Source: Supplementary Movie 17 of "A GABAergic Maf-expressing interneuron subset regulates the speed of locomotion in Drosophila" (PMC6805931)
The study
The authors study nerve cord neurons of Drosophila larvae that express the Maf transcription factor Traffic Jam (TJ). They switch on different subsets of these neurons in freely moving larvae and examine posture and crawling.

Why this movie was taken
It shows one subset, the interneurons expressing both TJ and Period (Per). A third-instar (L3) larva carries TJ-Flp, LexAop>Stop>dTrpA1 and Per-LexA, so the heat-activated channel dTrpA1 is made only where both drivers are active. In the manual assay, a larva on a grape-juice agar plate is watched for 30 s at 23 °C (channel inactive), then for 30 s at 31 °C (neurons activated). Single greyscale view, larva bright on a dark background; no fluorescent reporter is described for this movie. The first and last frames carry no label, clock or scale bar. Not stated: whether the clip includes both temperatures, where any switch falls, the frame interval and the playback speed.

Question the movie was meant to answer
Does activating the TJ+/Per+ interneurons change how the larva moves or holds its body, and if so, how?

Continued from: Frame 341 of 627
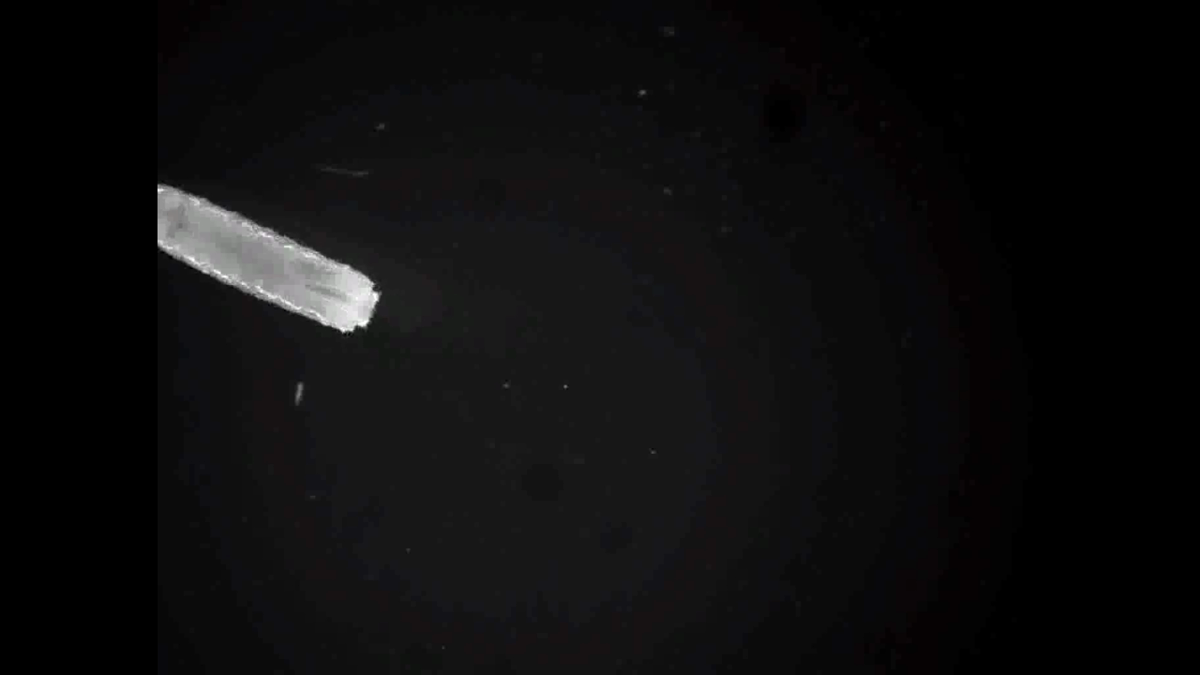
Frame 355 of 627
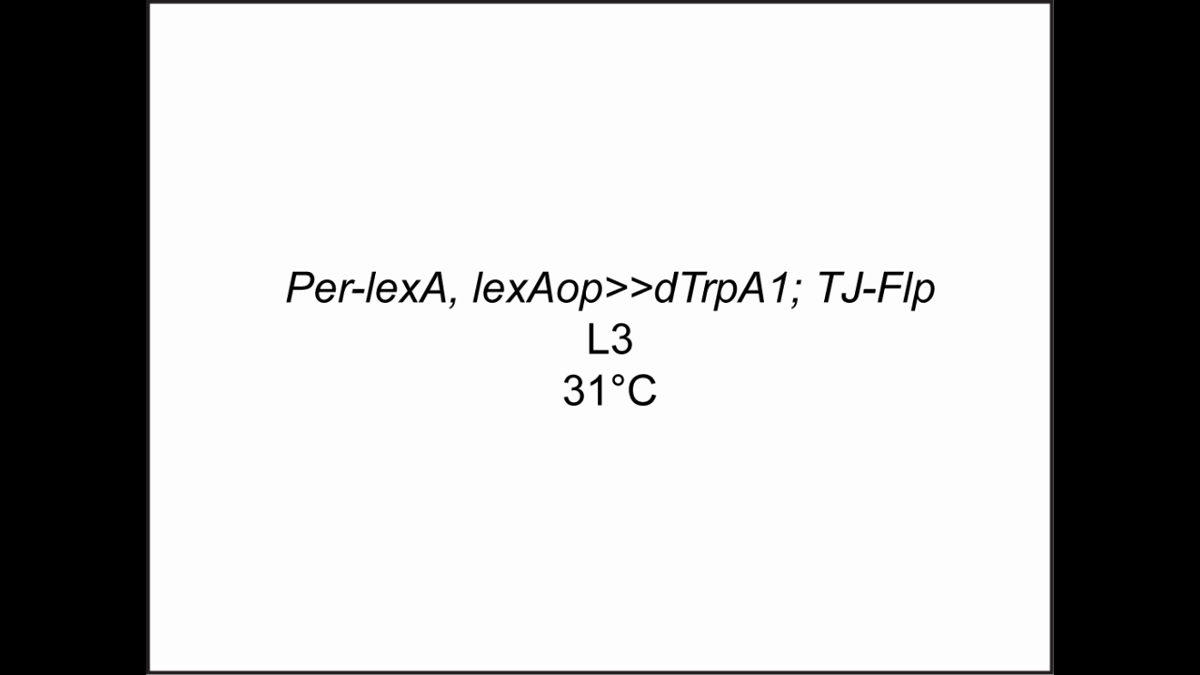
The TJ+/Per+ interneurons are about to be tested in their active state: a title card now announces 31 °C for this L3 genotype, with no larva in view. In other work dTrpA1 opens above roughly 25-27 °C, so cells that carry it should depolarise and fire for as long as the larva stays warm, outside their normal timing in each wave. Just before the card the larva, still half in view, appears frozen, but the whole image is held there, so this is not an arrest of crawling.

The 23 °C clip thus ends with a clear baseline: strides about 21 frames apart, each worth roughly a sixth of a body length, with transient head sweeps, reversible bends and only brief pauses.

If these cells mostly inhibit motor neurons, forcing them to fire would probably weaken or shorten segmental contractions, or delay the next wave, and slow or stop crawling. Excitatory members could instead produce sustained contraction or bending. The card does not say whether the same larva follows.

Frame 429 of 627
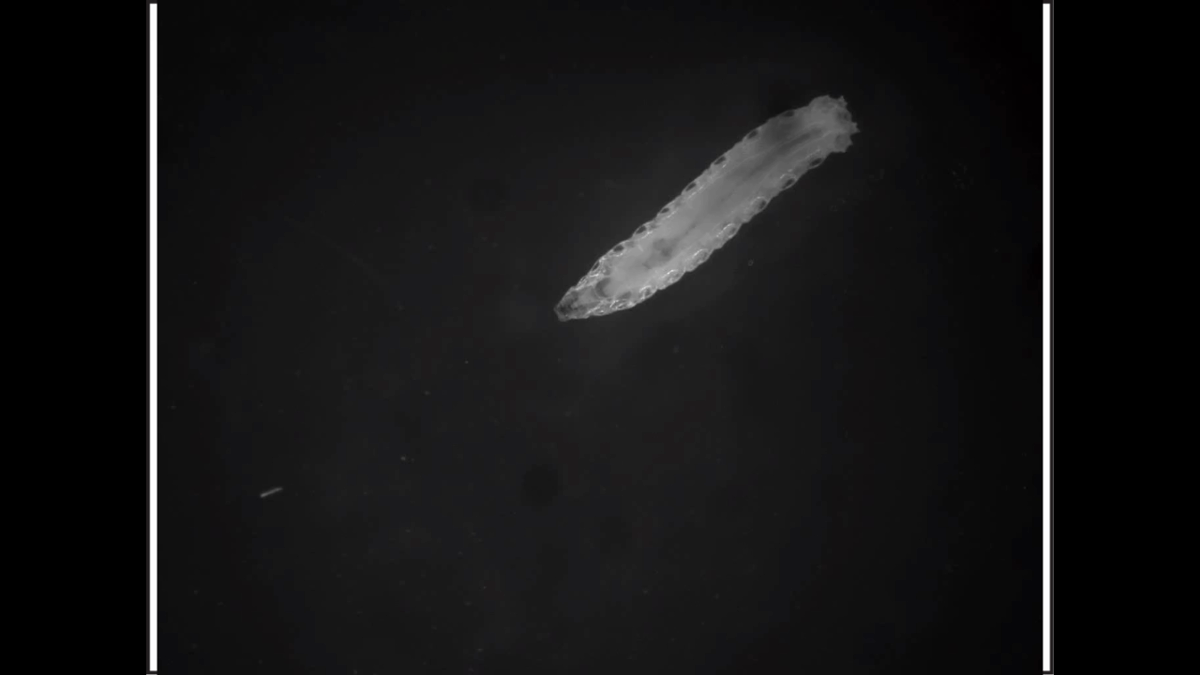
The larva is now in the warmed condition announced by the card, so dTrpA1 should be open and the TJ+/Per+ interneurons should be depolarised. The body lies almost straight, with a narrow head and a broad tail, and is neither curled nor bent to one side. Whatever these cells are doing, they are not holding left and right muscles in a strongly unequal state at this moment.

Cuticular folds scallop both flanks fairly evenly from front to rear, and no segment is obviously narrower or more bunched than its neighbours. A wave may therefore be absent at this instant. That fits a pause between strides, widespread inhibition of motor neurons, or even low-level tone along the trunk. The baseline larva also showed a scalloped margin between tail steps, so the folds alone are not a sign of activation.

This is a single view of the warmed larva, so I cannot say whether it is crawling. The useful test is whether head and tail now advance in strides or stay in place.

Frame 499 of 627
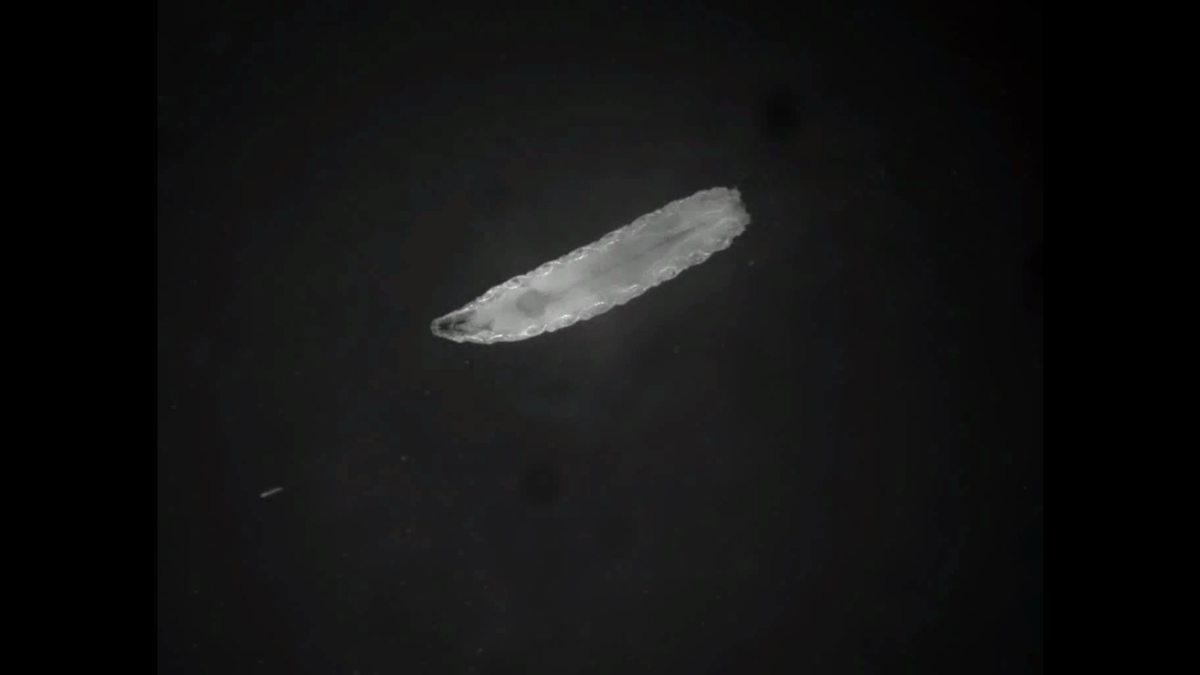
The warmed larva crawls, so firing of its TJ+/Per+ interneurons, assuming dTrpA1 is open, has not blocked the motor rhythm or locked the posture. Tail and head advance mostly in alternation. The tail steps in three times, mostly behind a nearly still head, and between these steps the head extends, most clearly with a sideways bend off the trunk and later nearly straight. Before the third step the larva lies stretched and scalloped, shifting only its head, while its tail stays put for about 30 frames, roughly twice the longest baseline hold. The flanks smooth out along part of the trunk during tail steps and return between them, as at baseline, so the earlier scalloped view was probably a pause rather than steady tone.

The trunk swings more than ten degrees onto the head's heading, so muscle drive can still be biased to one side and then released.

Head and tail gain nearly two-fifths of a body length, about 70% of the baseline pace per frame. The long hold suggests delayed wave initiation, as inhibition by these cells might cause. Turning, individual variation or incomplete warming could also explain it, and new images come less often in this clip, so it may simply play more slowly.

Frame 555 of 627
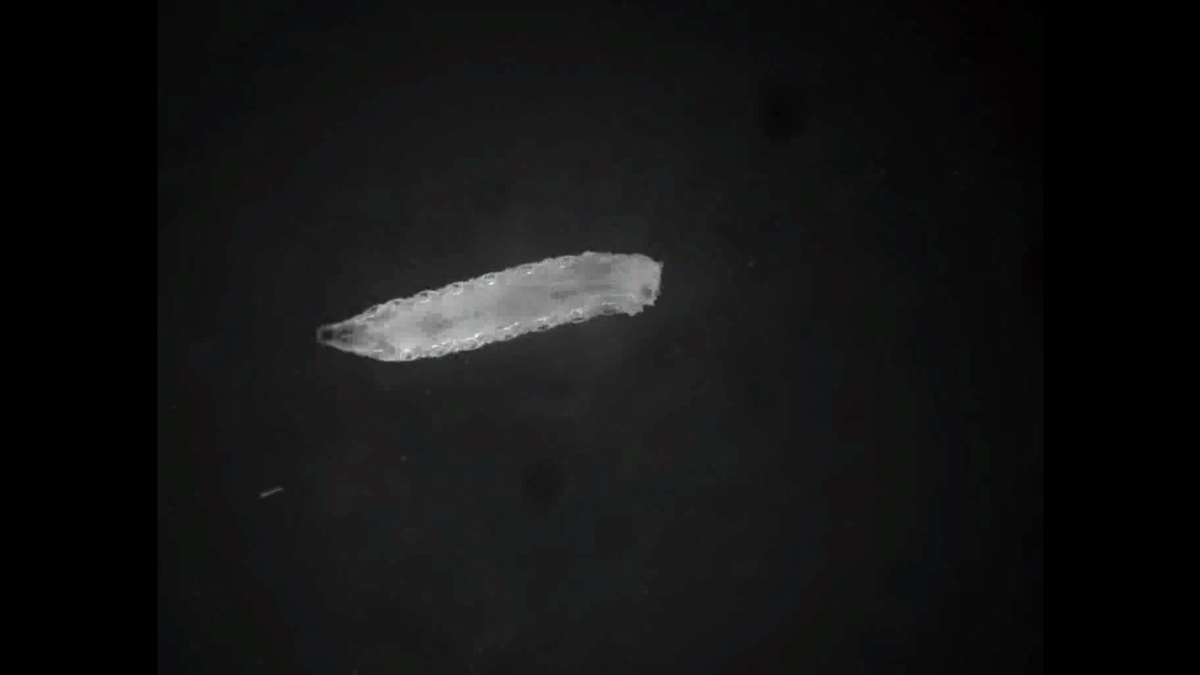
The warmed larva keeps crawling, its motor circuit alternating tail shortening with head extension while it steers. The front first rounds as the head draws back slightly. The head then extends three times, each by roughly a tenth of a body length, and larger tail steps fall between these reaches. Mouth-hook grip probably lets posterior contractions pull the rear in, and the flanks lose much of their scalloping during these steps.

At the second reach the head bends sideways off the trunk, whose axis turns about twelve degrees over the interval, and then nearly straightens. Left-right muscle drive is therefore still adjustable, without sustained bending or flaccid paralysis.

Head and tail each gain about a third of a body length, repeating the slower pace per frame seen after the card. The three strides follow each other about 23 frames apart, close to the baseline rhythm, but each carries the larva little more than a tenth of a body length instead of about a sixth. Here the loss therefore lies mainly in stride length, as if segments contracted less strongly or less fully, which inhibition of motor neurons could cause. Steering and individual variation leave this unproven.

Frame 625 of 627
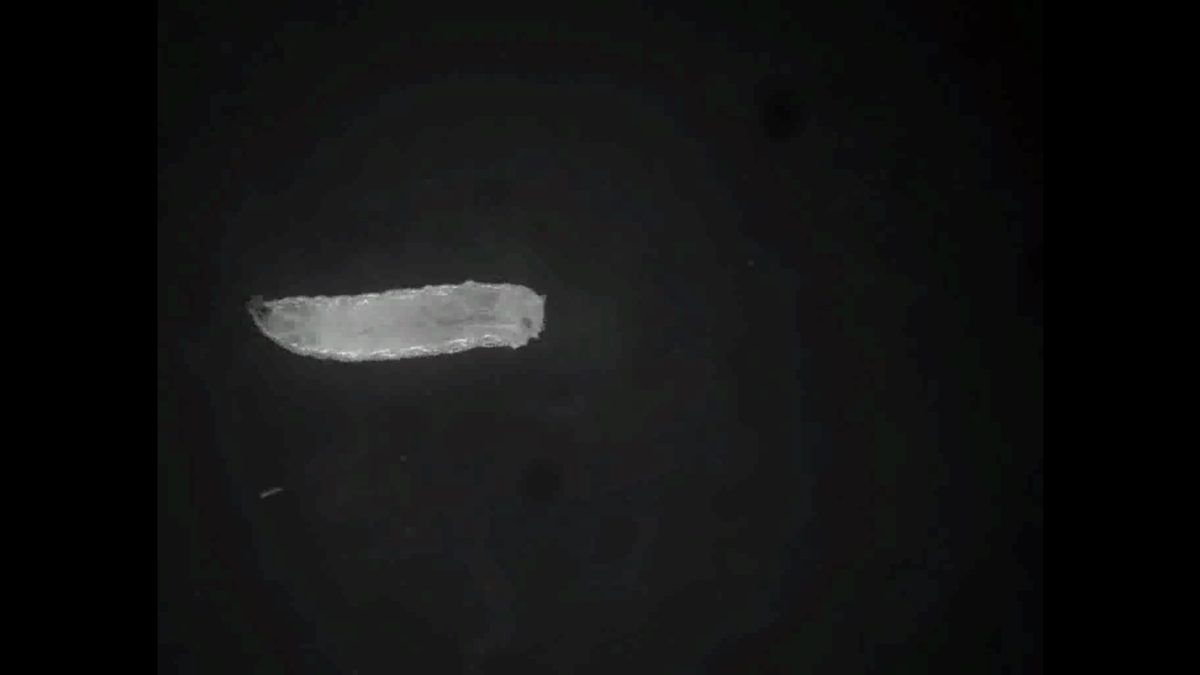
The warmed larva samples with its head before resuming larger steps, so its motor circuit still alternates steering with propulsion. The head sweeps to one side and then the other while the tail gains less than a tenth of a body length. Lateralised contraction of the anterior muscles probably produces each bend. The rhythm does not stop: between the two sweeps the flanks smooth and the front turns blunt, as in earlier strides, but the tail barely follows. The tail then steps in strongly, the head extends, again toward the second side, and the tail steps once more, leaving the body more than a tenth shorter, probably before another extension.

The trunk turns about six degrees toward the second sweep, without locked curling or paralysis. The tail gains about a third of a body length and the head a fifth, again slower per frame than before the card. Strides recur about every 26 frames, so the shortfall comes from small strides made while the head bends, as well as from slightly longer intervals. Slowing by activated TJ+/Per+ neurons is plausible but unproven from this larva alone.

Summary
Larval crawling depends on motor neurons in the nerve cord recruiting body-wall muscles from tail to head, while interneurons set wave frequency and contraction duration. Unequal left-right drive steers the head. Here, warming should open dTrpA1 only in TJ+/Per+ interneurons, so they should fire outside their normal timing.

An opening card gives 23 °C. In frames 73-341 the larva made strides about 21 frames apart, each worth roughly a sixth of a body length. The tail stepped in, sometimes jointly with the head, and the head extended. Bends were mild and reversible, and pauses brief (longest within 267-305). Its head had left view when the clip ended; the image is held from 343 to 353.

A card at frame 355 announced 31 °C. In frames 429-625 the larva still crawled without curling, paralysis or lasting arrest. Strides came about 23-26 frames apart, with one longer hold (about 465-494), and each gained only about an eighth of a body length. Tail steps and head extensions mostly alternated, and the trunk turned further, with sweeps to both sides in 555-625. Inhibition of motor neurons could shorten strides or delay waves, but neither neurons nor segmental waves were visible.

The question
Partly. Activation did not lock posture or abolish crawling, but the larva was slower: per frame, tail progress after warming was about two-thirds of baseline (0.53 against 0.79 body lengths per 100 frames).

The study's control movies make this more notable. A larva without the LexA driver (Supplementary Movie 14) sped up at 31 °C, from 0.89 to 1.31 body lengths per 100 frames, its stride interval falling from 21 to 13 frames; the split-LexA control (Movie 19) also sped up. The TJ+/Per+ larva gained no such acceleration. A TJ+/Per+/Gad1+ larva (Movie 20) slowed to about 0.6 of its 23 °C pace, which suggests that GABAergic members contribute. In the tracker movies at 31 °C, TJ+/Per+ larvae (Movie 18) covered about half as many body lengths per frame as controls (Movie 8). Together these suggest that TJ+/Per+ activity restrains crawling speed.

Limits remain: these are single larvae per clip in the manual movies, larva identity is unknown, and frame intervals are unstated. The warmed clip shows about a fifth fewer new images per frame than the 23 °C clip. If it merely plays slower, the drop shrinks to roughly 15%, though the heat-induced speeding is still missing.

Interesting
1. Heat shortened the stride interval strongly in control larvae (21 to 13 frames in Movie 14) but not here (21 to about 24), while stride length fell by about a quarter. TJ+/Per+ firing might prolong the gap between waves; in other work larvae set frequency mostly through that gap, under GABAergic control (PMC10409504). Confidence is moderate for missing acceleration, low for mechanism. Timed recordings of many larvae with muscle calcium imaging would separate wave duration, interval and contraction strength.

2. Head and tail moved loosely together at baseline (speed correlation 0.35) but in alternation after warming (-0.29), whereas the Movie 14 control stayed tightly coupled at both temperatures (above 0.9). Weaker contraction could disturb the piston phase. Confidence is low to moderate, because coupling also fell with heat in the Movie 19 control and bending affects the measure. High-speed tracking of segment boundaries would test it.

3. The warmed larva turned about 35° between frames 429 and 625. Baseline netted only about 12°, but it swung some 20° and partly back, and the Movie 14 control turned nearly 20° at 23 °C. TJ+/Per+ activity might favour exploration, but confidence is low. Scoring sweep rate in many larvae, with heated genetic controls, would test it.

